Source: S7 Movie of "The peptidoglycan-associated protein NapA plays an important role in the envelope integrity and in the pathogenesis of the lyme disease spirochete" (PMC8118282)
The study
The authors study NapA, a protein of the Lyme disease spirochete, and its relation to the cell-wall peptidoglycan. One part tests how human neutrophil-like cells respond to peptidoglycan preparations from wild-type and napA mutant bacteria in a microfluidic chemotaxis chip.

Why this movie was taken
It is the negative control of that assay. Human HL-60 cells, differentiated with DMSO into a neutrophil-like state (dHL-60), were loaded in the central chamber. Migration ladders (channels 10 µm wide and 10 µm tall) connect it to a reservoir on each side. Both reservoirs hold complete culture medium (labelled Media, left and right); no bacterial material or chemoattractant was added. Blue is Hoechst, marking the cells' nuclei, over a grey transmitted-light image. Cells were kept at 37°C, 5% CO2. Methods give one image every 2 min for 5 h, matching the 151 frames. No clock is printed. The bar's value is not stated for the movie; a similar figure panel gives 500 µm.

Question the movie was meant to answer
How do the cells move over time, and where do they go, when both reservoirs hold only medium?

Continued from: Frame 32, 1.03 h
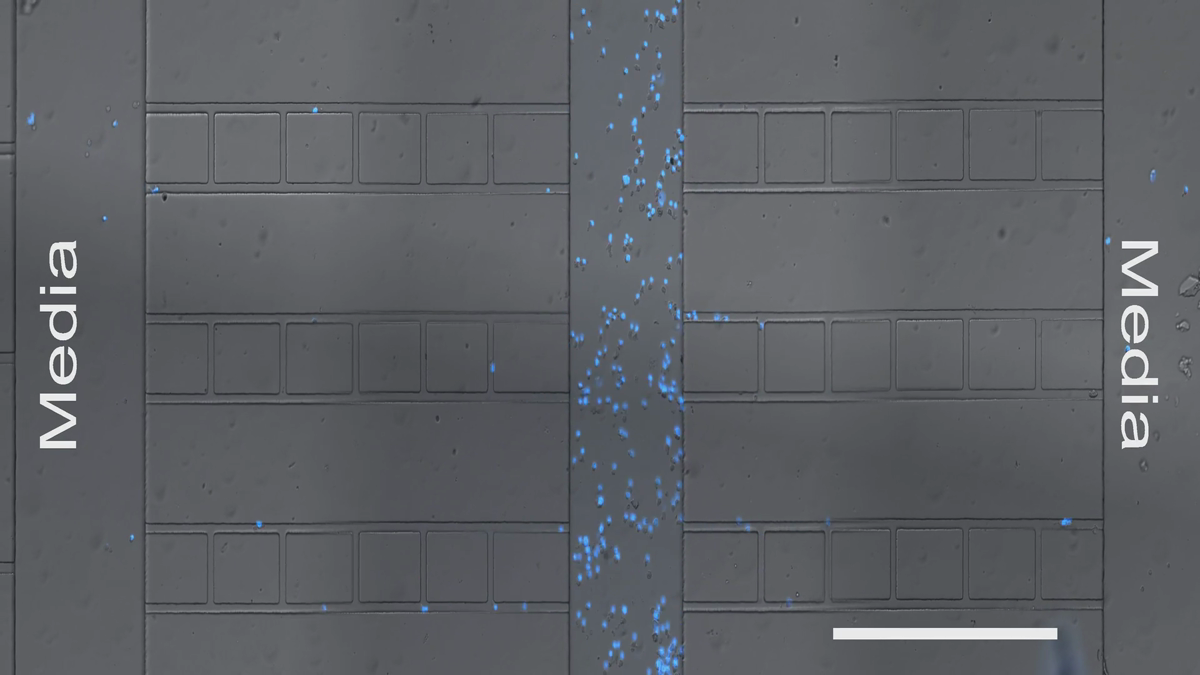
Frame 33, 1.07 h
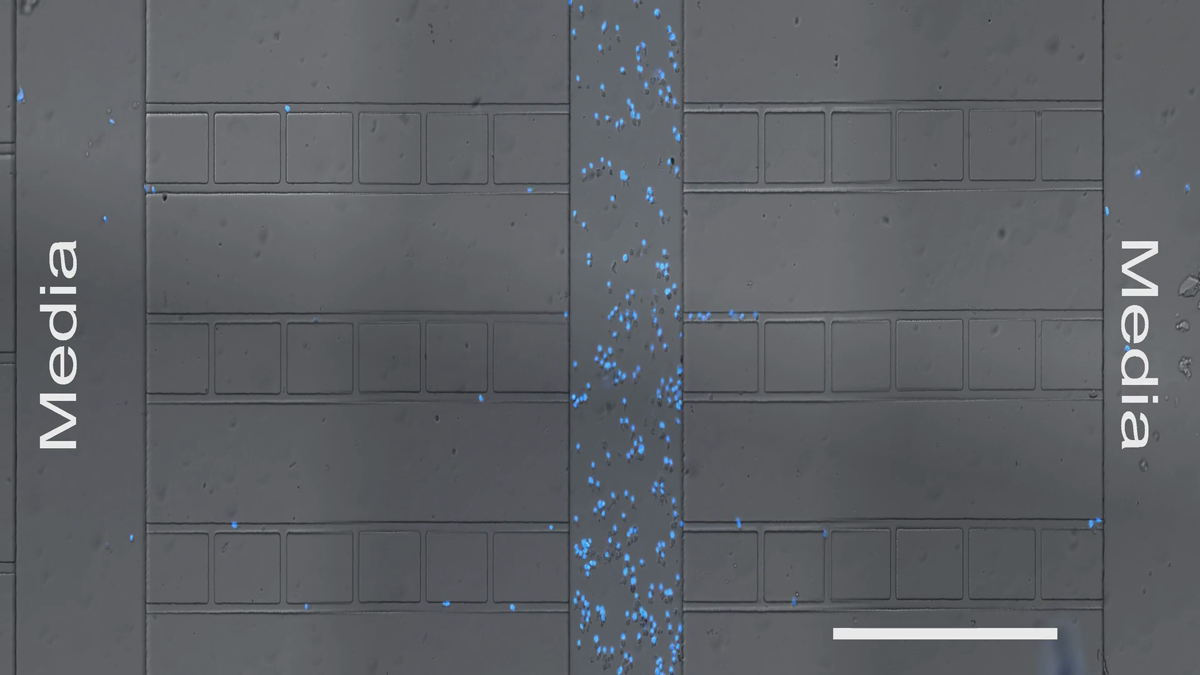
The dHL-60 cells still split between persistence and turning, with no shared direction. In the left middle ladder, the cell in the link reaches the opposite rail and turns outward, so its inward run has become an outward one. Both visible upper-ladder cells on the left also move outward, at about 21 and 32 µm/min (500 µm bar). The nuclei at that ladder's outer end barely move, so re-entry there has gone no further.

The right middle ladder now holds about seven nuclei before its first junction. The front cell backs slightly out of the link opening while followers advance at roughly 17 µm/min and close the gap. A stalled leader, or confined fluid resisting several cells, could produce this queue. In the right lower ladder, one cell enters a link, while the foremost cell nears the exit with its nucleus pinched into two lobes. Probably the nucleus is deforming as the cell squeezes along the channel, because only one cell came down this rail.

A few reservoir cells travel about 30 µm/min while neighbours stay put, which fits crawling rather than drift. Chamber nuclei are rearranged again, probably by flow.

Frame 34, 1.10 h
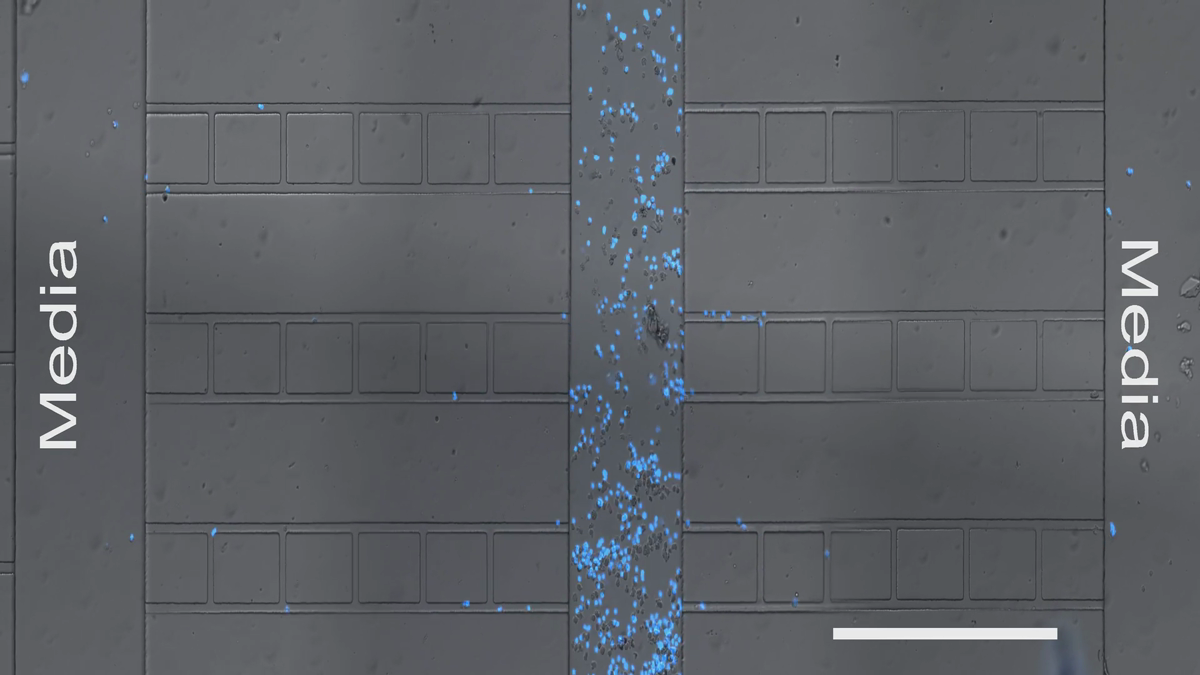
Cells leave and re-enter the ladders in the same two minutes, as unguided motility predicts. In the right lower ladder, the cell at the exit emerges into the reservoir with an elongated nucleus, so one more cell has escaped. At the left upper ladder's outer end, one nucleus now advances inward at about 16 µm/min (500 µm bar), while its neighbour goes back to the reservoir wall, so the re-entry that had stalled resumes for one cell only.

The right middle queue loosens at its head: two nuclei reach the junction, one on the rail and one at the link opening, so the block was temporary. In the left lower ladder, two cells on one rail close on each other from opposite sides, while leaders in the left upper and middle ladders hold about 29 µm/min outward.

Chamber nuclei become much denser toward one end and a dark aggregate appears, too abruptly for crawling. Flow probably delivered fresh cells, enlarging the pool feeding the ladders, including newcomers at the right-hand mouths. Entry counts therefore no longer reflect motility alone.

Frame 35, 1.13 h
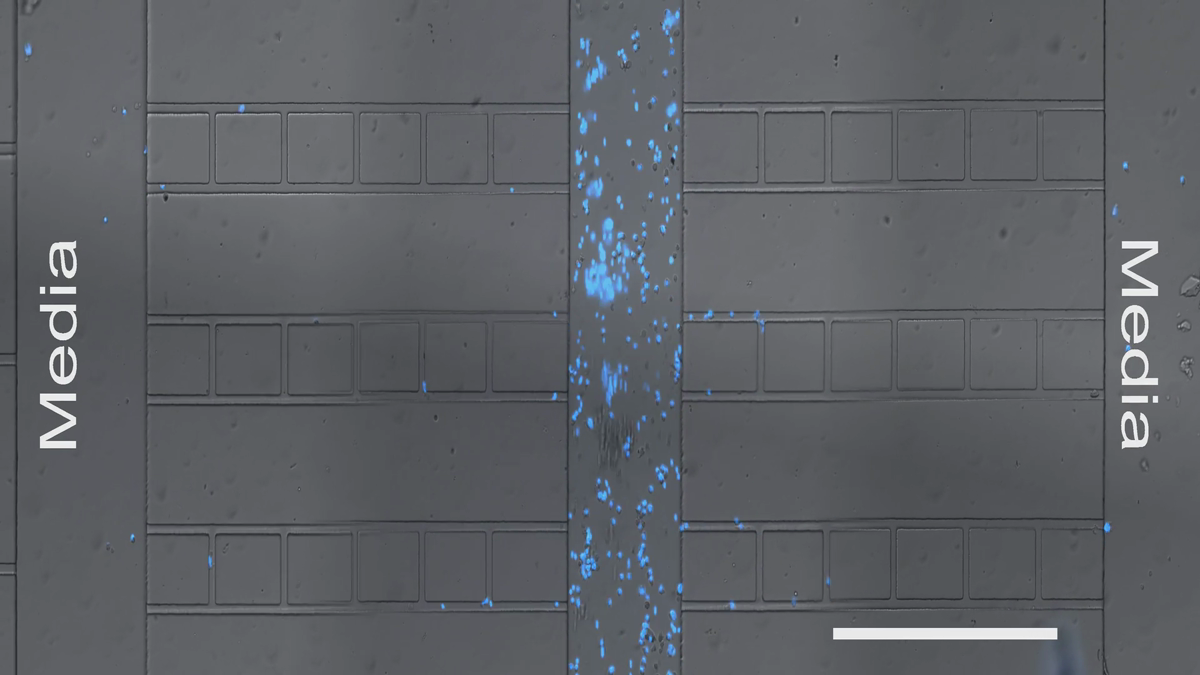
Two dHL-60 cells on the left drop straight outward runs and turn into links, which fits fronts re-choosing at branches without guidance. The lower-ladder leader goes well into its link at about 33 µm/min (500 µm bar), and a middle-ladder cell begins its turn. On the right, one lower-ladder cell moves farther through its link while another advances along the rail, both at about 32, and a newcomer enters the middle ladder. The middle queue scarcely advances, although one nucleus starts into the link.

The cell that escaped from the right lower ladder now rests against the reservoir wall beside the exit, its nucleus compact again. It probably relaxed once free of the channel and has not re-entered. Re-entry at the left upper ladder stalls again, the nucleus inside slipping slightly back toward the reservoir.

Chamber cells and debris streak lengthwise within the exposure while ladder nuclei stay sharp, strong evidence for flow. The earlier crowding at one end has largely cleared, so that larger local pool was temporary.

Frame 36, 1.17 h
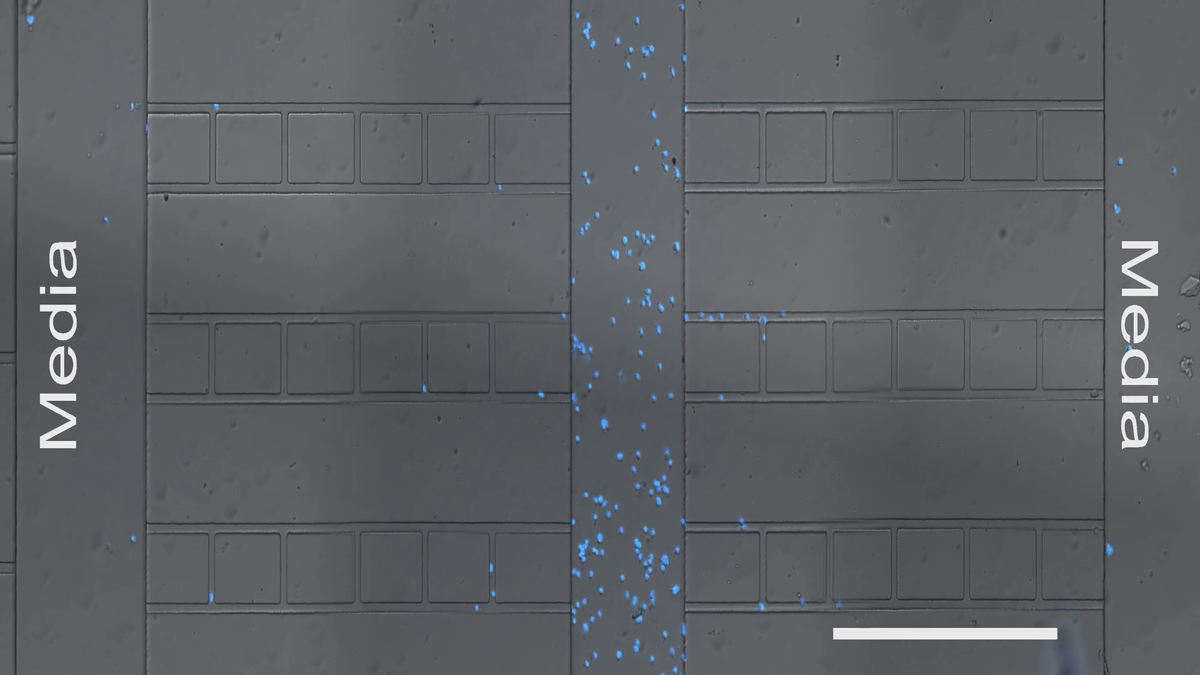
Flow has flushed many dHL-60 cells out of the central chamber, since its clumps and many single cells vanish within two minutes while the ladders gain only a few. About 120 nuclei remain, against roughly 165 before the surge and about 220 just before this frame, and the end that was already sparse is thinned most. The remaining nuclei sit sharply with their bodies, so flow has probably slowed again. The pool feeding the ladders has now shrunk by about a quarter, so later entry rates need that correction.

Cells inside the ladders keep crawling, shielded from most of this flow. The right middle queue opens at its head: one cell passes the junction along the rail, another goes deeper into the link, and followers move up. In the left lower ladder, the leader nearly completes its link at about 39 µm/min (500 µm bar). By the simplest matching, the two cells behind enter one link in turn, while the cell ahead of them on the rail heads back chamberward.

The right lower escaper moves away along the reservoir wall, still motile outside the channel. The nucleus that had re-entered the left upper ladder is no longer visible inside.

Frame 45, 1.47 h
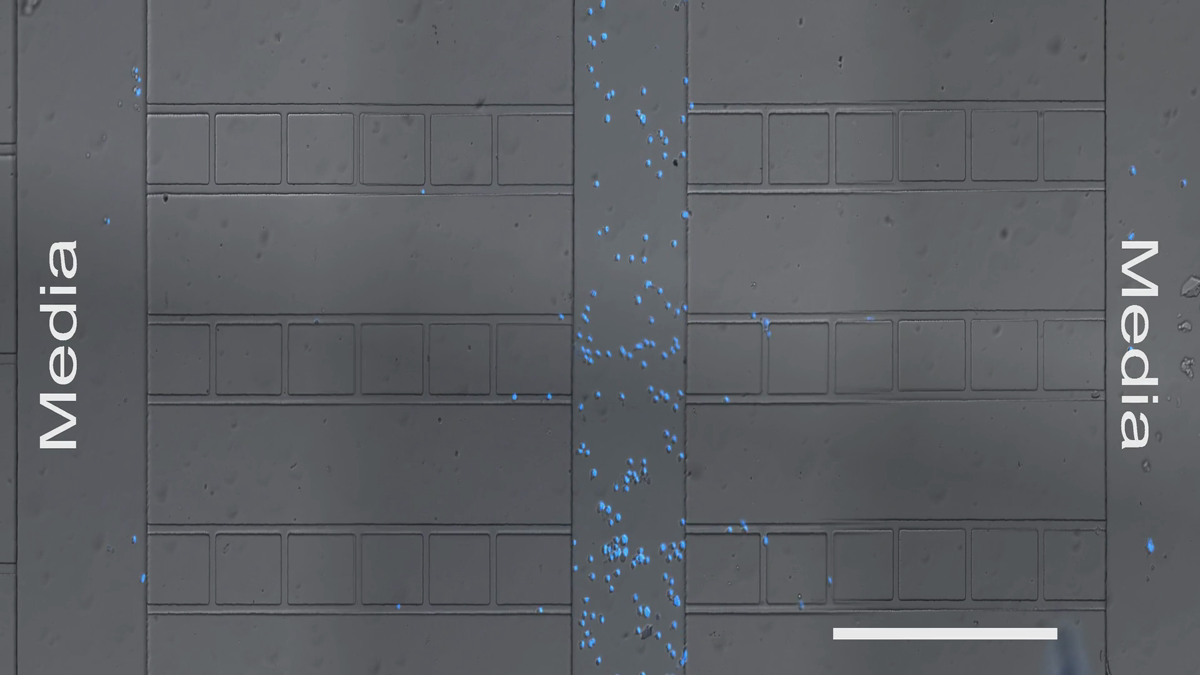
The dHL-60 cells keep crawling without a shared direction, and two more leave on the left while most others turn. There, the lower-ladder leader and the upper-ladder cell reach the reservoir by about 1.3 h, within a few minutes of each other. The upper one then probably joins a small group of nuclei along the reservoir wall, and the lower one goes one way along the wall, then back.

In the left middle ladder, two cells approach head-on, then both travel chamberward, the inner one reversing at a nuclear gap of tens of micrometres. Contact or fluid pressure could have collapsed its front. The pair touches briefly at about 1.43 h and parts again. In the left lower ladder, one cell crosses a link and returns to the mouth.

The right middle queue shrinks from about seven nuclei to three near the junction, with one farther out. Most of the missing cells probably went back to the chamber. In the right lower ladder, by simplest matching, one cell crosses the second link and doubles back to the first, a detour with no outward gain.

Chamber nuclei draw into compact clumps over several minutes. At the same time the population drifts together toward its denser end at about 3 µm/min, opposite to the early drift, so slow reverse flow could gather them; adhesion or local attraction may add to it.

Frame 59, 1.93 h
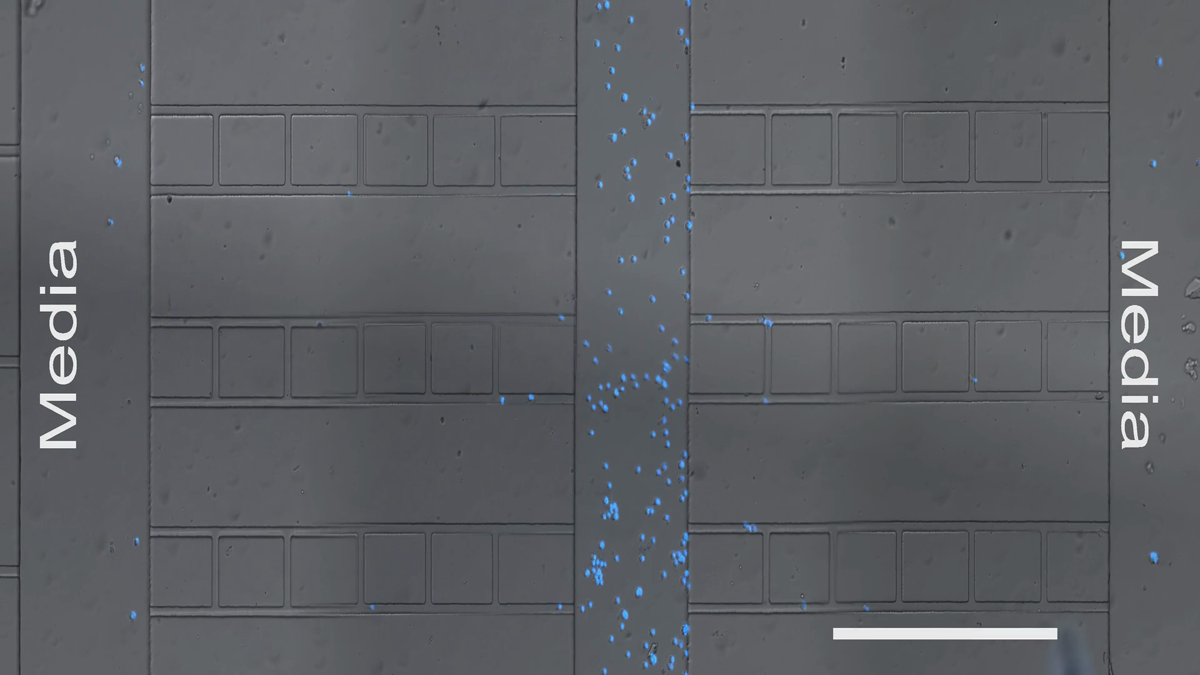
The ladders now hold mostly slow dHL-60 cells, and I see no new escape in 28 minutes. Persistent cells may already have left, leaving those with weaker or unstable fronts, although a general slowdown is possible. The left upper-ladder cell averages only about 6 µm/min (500 µm bar), most of it early, and the left middle pair stalls after its front cell briefly enters a link and backs out.

Turning still redirects the few movers. In the right middle ladder, the outermost cell runs outward at about 14 µm/min, crosses a far link, goes back chamberward and returns to that link's opening. By simplest matching, another crosses the first link, goes chamberward, then returns to the junction, while a third creeps back toward the mouth. In the left lower ladder, a cell goes chamberward, then about 150 µm outward before pausing. Three cells remain bunched near the right lower ladder's first junction, as one apparently exits to the chamber.

Chamber clumps shift, scatter and re-form, and nuclei leave the left wall while the right wall gains. The whole population drifts about 100 µm toward its denser end, roughly 4 µm/min. Such common motion weakens the case for swarming and favours slow flow with transient contacts. In the left reservoir, one cell leaves the wall group, so some cells there remain motile.

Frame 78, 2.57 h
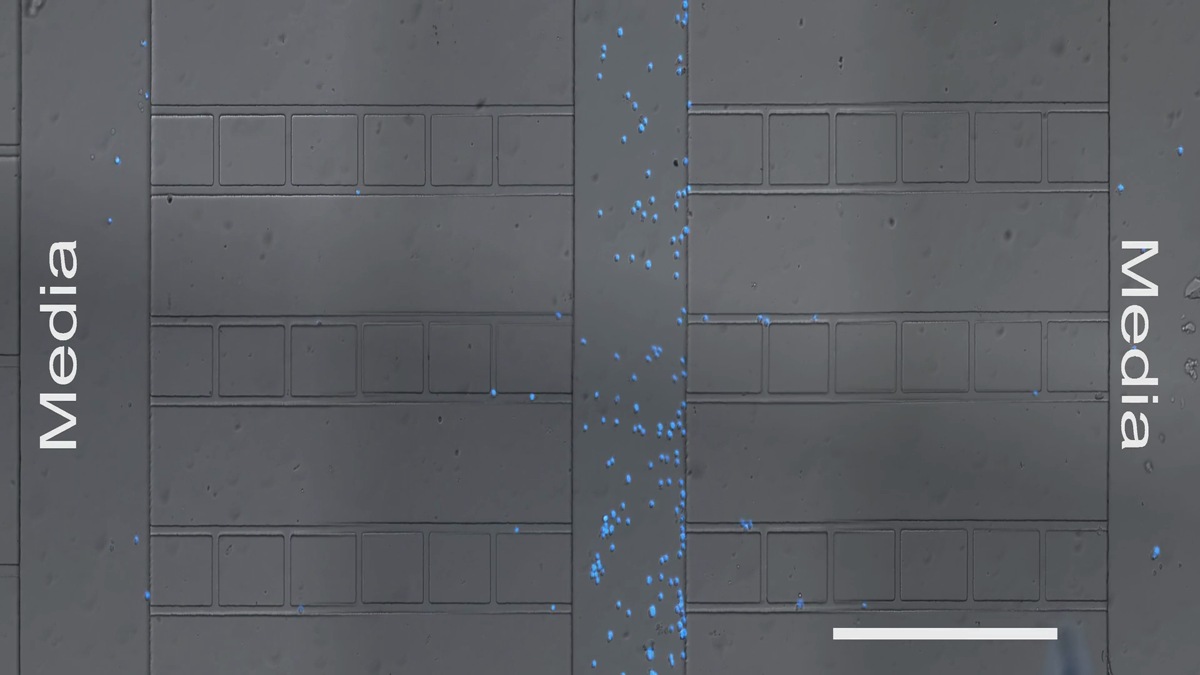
The few dHL-60 cells still travelling lose direction without anything holding it, so again none clearly escapes. In the right middle ladder, the outermost cell leaves its link and approaches the exit at roughly 14 µm/min (500 µm bar), then turns back and enters the last link by 2.57 h. A second crosses a link and hovers at the next junction. In the left lower ladder, one cell runs about 180 µm outward at some 13 µm/min and then stops for good within this interval, while a newcomer enters about 170 µm on the other rail, stalls and backs up. In the right lower ladder a newcomer enters, retreats, then passes the first junction. Repolarization fits these reversals, as no close neighbour is visible at the exit. The left middle pair and the bunch at the right lower junction hardly move. This fits persistent cells leaving first, though fatigue is possible.

In the chamber, two compact clusters near the left wall last throughout. Their lack of clear growth favours adhesion over swarming. The left wall empties while more cells line the right wall, mostly its lower half; the chamber population still drifts toward that end, now at about 2 µm/min, so flow probably helps to collect them there. Few enter. A right reservoir cell nears the upper exit from outside, so it is no arrival.

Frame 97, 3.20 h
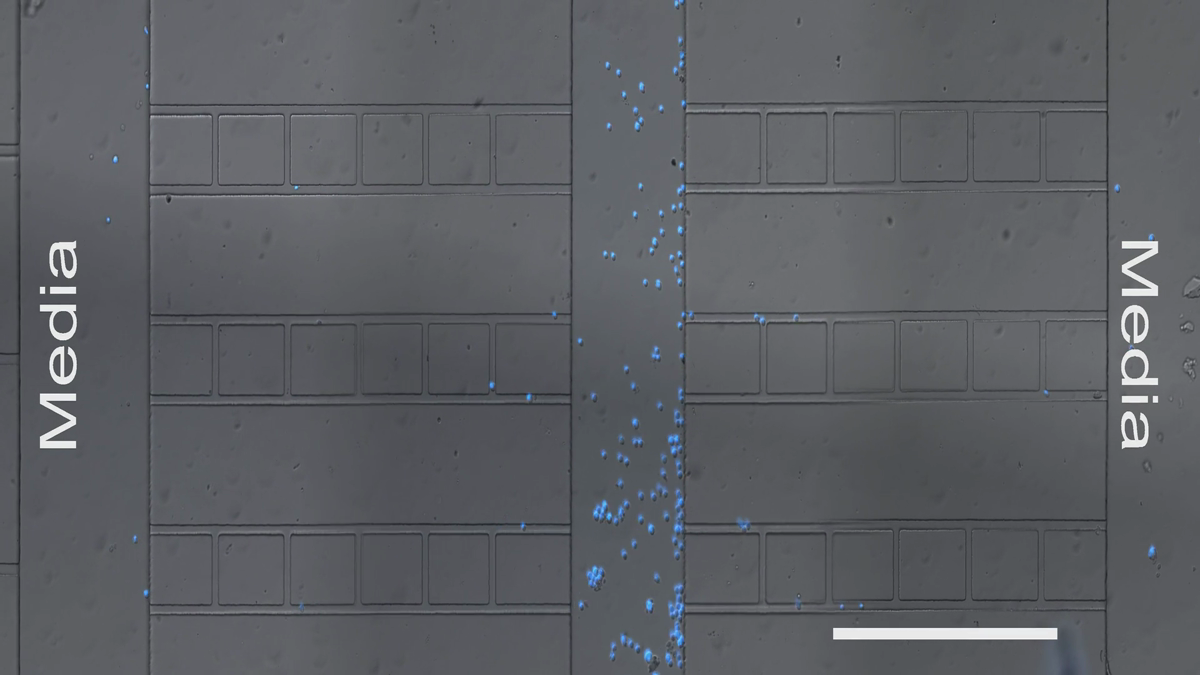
The dHL-60 cells have largely stopped travelling in the ladders, and I see no escape. The two clearest movers creep outward: one in the left upper ladder by about 130 µm, averaging only 3-4 µm/min (500 µm bar), and one in the right lower ladder by about 100 µm, most of it in the first 20 minutes before it stops near a stationary neighbour. In the left lower ladder, a cell near the mouth creeps back into the chamber by about 3.0 h; on the right, the innermost middle-ladder cell drifts back to its mouth. The cell that turned back from the right middle exit now lingers by the last link. Spontaneous polarity is probably weaker or shorter-lived in these remaining cells, through early loss of the best migrators, fatigue, or both.

In the chamber, the common drift falls below about 1 µm/min. The lower cluster near the left wall rounds up into a compact rosette without clearly growing, and the one above gains neighbours by 3.20 h. Adhesion suffices, but local attraction at the upper one is harder to dismiss. More cells also line the right wall, about half of the nuclear signal by now, without a matching rise in entry, so proximity alone does not drive it.

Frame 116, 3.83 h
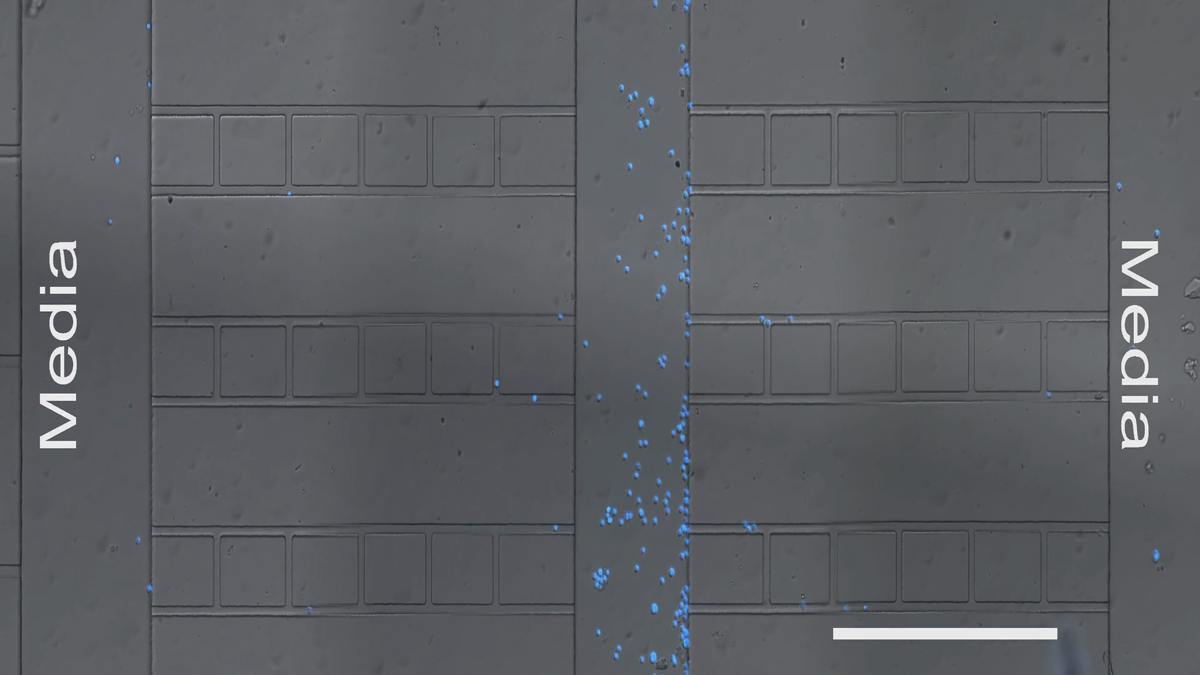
The dHL-60 cells in the ladders are now slow and go nowhere, and again none escapes. The clearest mover, in the left upper ladder, goes about 55 µm chamberward within some 12 minutes, then turns and creeps outward past its starting point, a net gain of only about 20 µm. Repolarization thus still occurs, but peaks at only a few µm/min. In the left lower ladder, a cell creeps chamberward about 65 µm in 38 min, or 1.7 µm/min (500 µm bar), more than tenfold slower than the early runs. The right middle cell beyond the queued pair backs toward it by about 20 µm. The left middle pair, the right lower cells and the reservoir cells hardly move. Because reservoir cells include earlier escapers, loss of the best migrators from the ladders cannot alone explain this; their fronts have probably weakened too, through fatigue, adhesion or cell decline, which Hoechst cannot distinguish.

In the chamber, the upper cluster near the left wall opens into a chain of separate nuclei, while the rosette below stays compact and unchanged in size. One cluster dispersing beside one that does not grow argues against sustained attraction; reversible adhesion suffices. Cells still line the right wall without clearly entering the ladders.

